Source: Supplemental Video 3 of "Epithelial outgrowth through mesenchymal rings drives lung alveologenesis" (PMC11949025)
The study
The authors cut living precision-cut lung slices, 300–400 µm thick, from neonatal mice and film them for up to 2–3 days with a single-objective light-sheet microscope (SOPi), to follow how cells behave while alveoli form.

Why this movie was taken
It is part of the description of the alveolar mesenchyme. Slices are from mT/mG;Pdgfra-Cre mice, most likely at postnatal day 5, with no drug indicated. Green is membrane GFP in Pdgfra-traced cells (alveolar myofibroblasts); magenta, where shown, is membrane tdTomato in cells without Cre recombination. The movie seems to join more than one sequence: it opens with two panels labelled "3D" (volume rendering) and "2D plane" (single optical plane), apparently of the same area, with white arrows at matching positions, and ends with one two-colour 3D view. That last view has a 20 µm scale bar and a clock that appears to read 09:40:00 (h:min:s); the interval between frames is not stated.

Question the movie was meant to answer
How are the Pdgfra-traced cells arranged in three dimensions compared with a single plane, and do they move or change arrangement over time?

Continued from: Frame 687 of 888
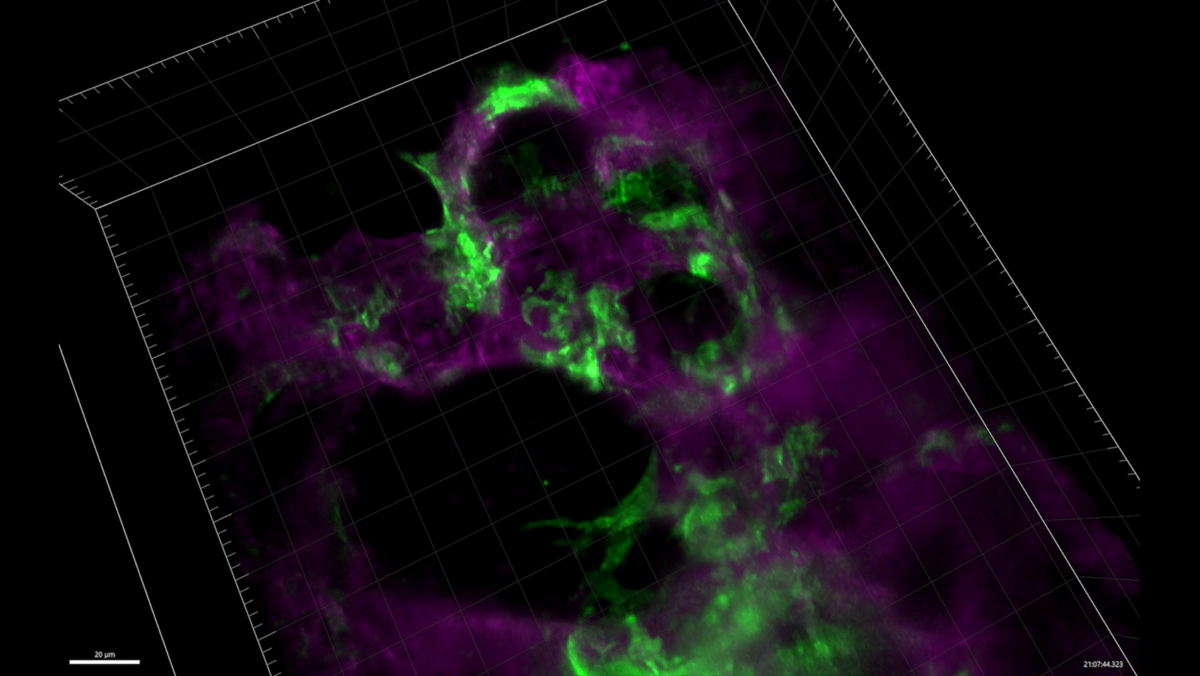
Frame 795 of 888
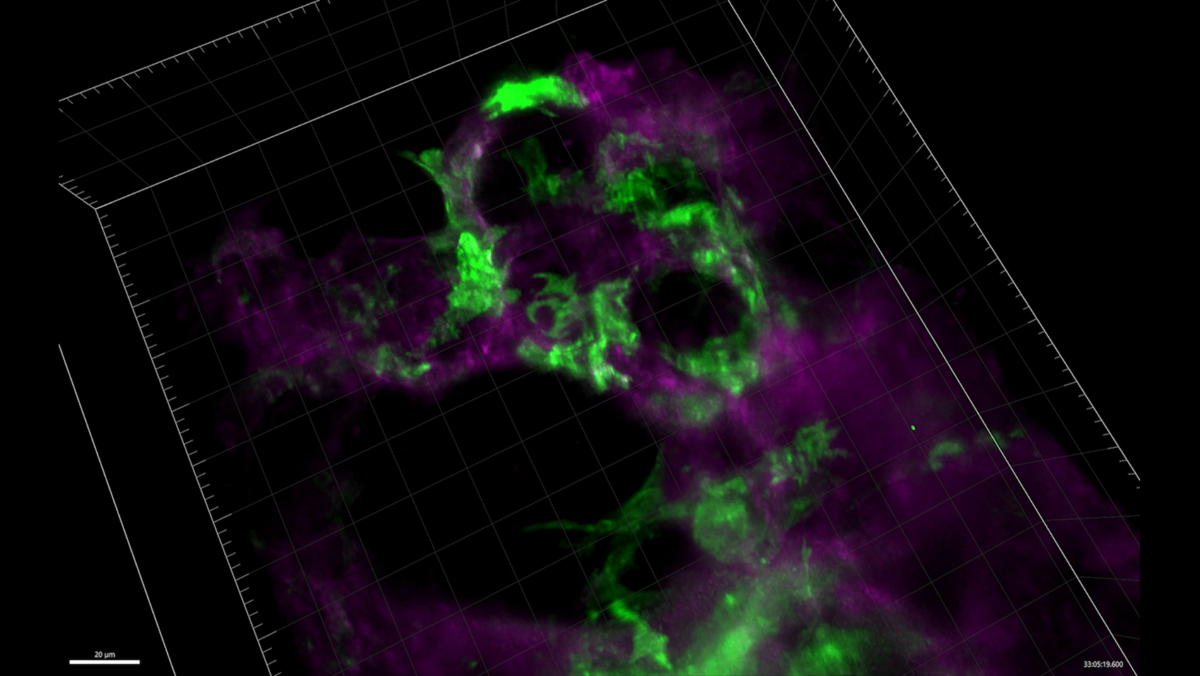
The Pdgfra-traced cells are now mostly holding their network and reinforcing it locally, over about 12 hours by the clock. The former ring group keeps its place, and its curved process still surrounds the GFP-poor pocket, so that arrangement lasts and the original collar does not re-form. The rounded cavity beside it stays open at nearly the same size while traced material along its outer and lower rim becomes thicker and more continuous. The compact bright spot on its upper rim gives way late to a more spread patch, perhaps a cell flattening along the wall.

The traced patch on the other side of the ring group becomes denser and, by about the middle of the interval, extends a tail toward the large airspace's edge. Protrusion along the septum is likely, without the cell body travelling far. GFP brightens in several patches while peripheral tdTomato weakens; reporter accumulation, bleaching or depth shift could contribute, so brightness alone does not show cell growth. The process reaching into the large airspace persists.

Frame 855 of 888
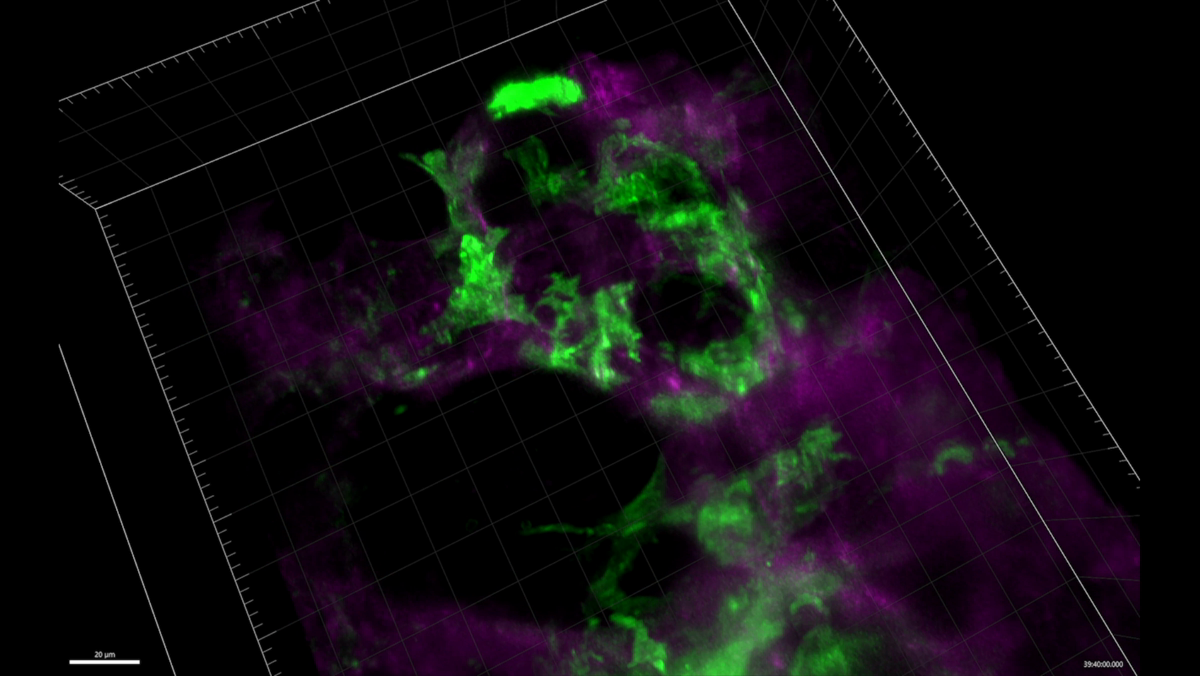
The Pdgfra-traced cells keep their positions while changing which neighbours they reach, over about 6.5 hours by the clock. The dense patch beside the former ring group spreads at its base into a fan. Within about the first hour, its near corner sends a thin process that meets the group's curved process; the bridge then broadens and lasts, so the two look continuous in this view. Actin-driven spreading along the septum probably does this, but membrane GFP cannot show whether the cells form a junction, overlap in depth or pull on each other.

Within the ring group, the curved process keeps the GFP-poor pocket almost fully enclosed, so this arrangement is holding where the original collar did not. The hooked process above the pocket changes more, shortening into a spiky tuft.

The rounded cavity stays open, and faint traced strands already present across its upper part become brighter and more continuous, probably fine processes on its wall at another depth. The traced process in the large airspace barely changes. After nearly 40 hours, restless processes on settled cells again favour local remodelling over migration.

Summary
In the neonatal lung, Pdgfra-lineage fibroblasts form a branched scaffold within septa, among epithelial, endothelial and immune cells. From other work, their elastin and tension help shape alveoli, and myofibroblasts surround alveolar entry rings (PMC10912381).

In the first area, a star-shaped cell or group with a long process came into view within a tuft beside a rounded space at a little over an hour, and had largely gone by about 21 hours. The process appeared far end first and faded middle first, so movement through the imaged depth explains this better than growth and retraction. Nearby, scattered cells consolidated into a cord by about 20 hours, which persisted to 39 h 40 min while its contacts with a neighbouring cell body shifted slightly.

In the second area, with a restarted clock, a compact ring roughly 20 µm across became spiky by about 9 hours and sent a process toward a neighbouring patch by about 11.5 hours. It then lost its original centre and opened into a wider network, with a loop around a new pocket by about 19 hours. That loop lasted to 39 h 40 min, and the neighbouring patch reached it at about 34 hours. Meanwhile, traced material built up around a neighbouring cavity. Protrusion and changing adhesion probably drive this, but depth shifts contribute and force was not measured.

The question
The movie partly answers it. For arrangement, the answer is fairly clear: traced cells form a branched, three-dimensional network that one plane cuts into spots and short strands. Frame 1 shows this best; frame 327 shows the plane sampling the cord but missing most of its neighbour. Projection can exaggerate connection, so physical junctions remain unproven.

For behaviour over time, arrangement changes locally: the cord forms between frames 109 and 217 and then holds, and the ring opens between frames 457 and 687, then keeps remodelling to 855. No cell visibly migrates far. However, individual cells were not resolved or tracked, and tissue shifts could hide or mimic short movements. The still frames at the ends of both sequences are held images and say nothing about stability.

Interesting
1. The ring cells spread instead of closing their centre (frames 457–687). A process advances before the centre is lost, and the group's footprint grows by about a third with almost no gain in traced area. They may be an alveolar entrance loosening, or fibroblasts changing neighbours. The opening is fairly certain; its cause is not. Myosin and elastin imaging, with blebbistatin and laser cuts, could test whether tension holds the ring.

2. As that ring opens, traced material increasingly surrounds the neighbouring cavity (frames 579–855). Cells could be building a new collar by extending along its wall. Confidence is moderate, because rising GFP and depth shift could contribute. Sparse multicolour labelling would track the cells; airway-filling dextran and CD31 staining would distinguish an airspace from a vessel.

3. A rounded body about 10 µm across contains bright GFP spots (frames 457–549). It stays in the septal wall for about 6 hours while its spots change position, then fades. It could be a macrophage that has engulfed traced-cell membrane, which would suggest fibroblast turnover, or a traced cell with internal vesicles. Confidence is low. A macrophage reporter, lysosome dye and apoptosis marker could separate these.

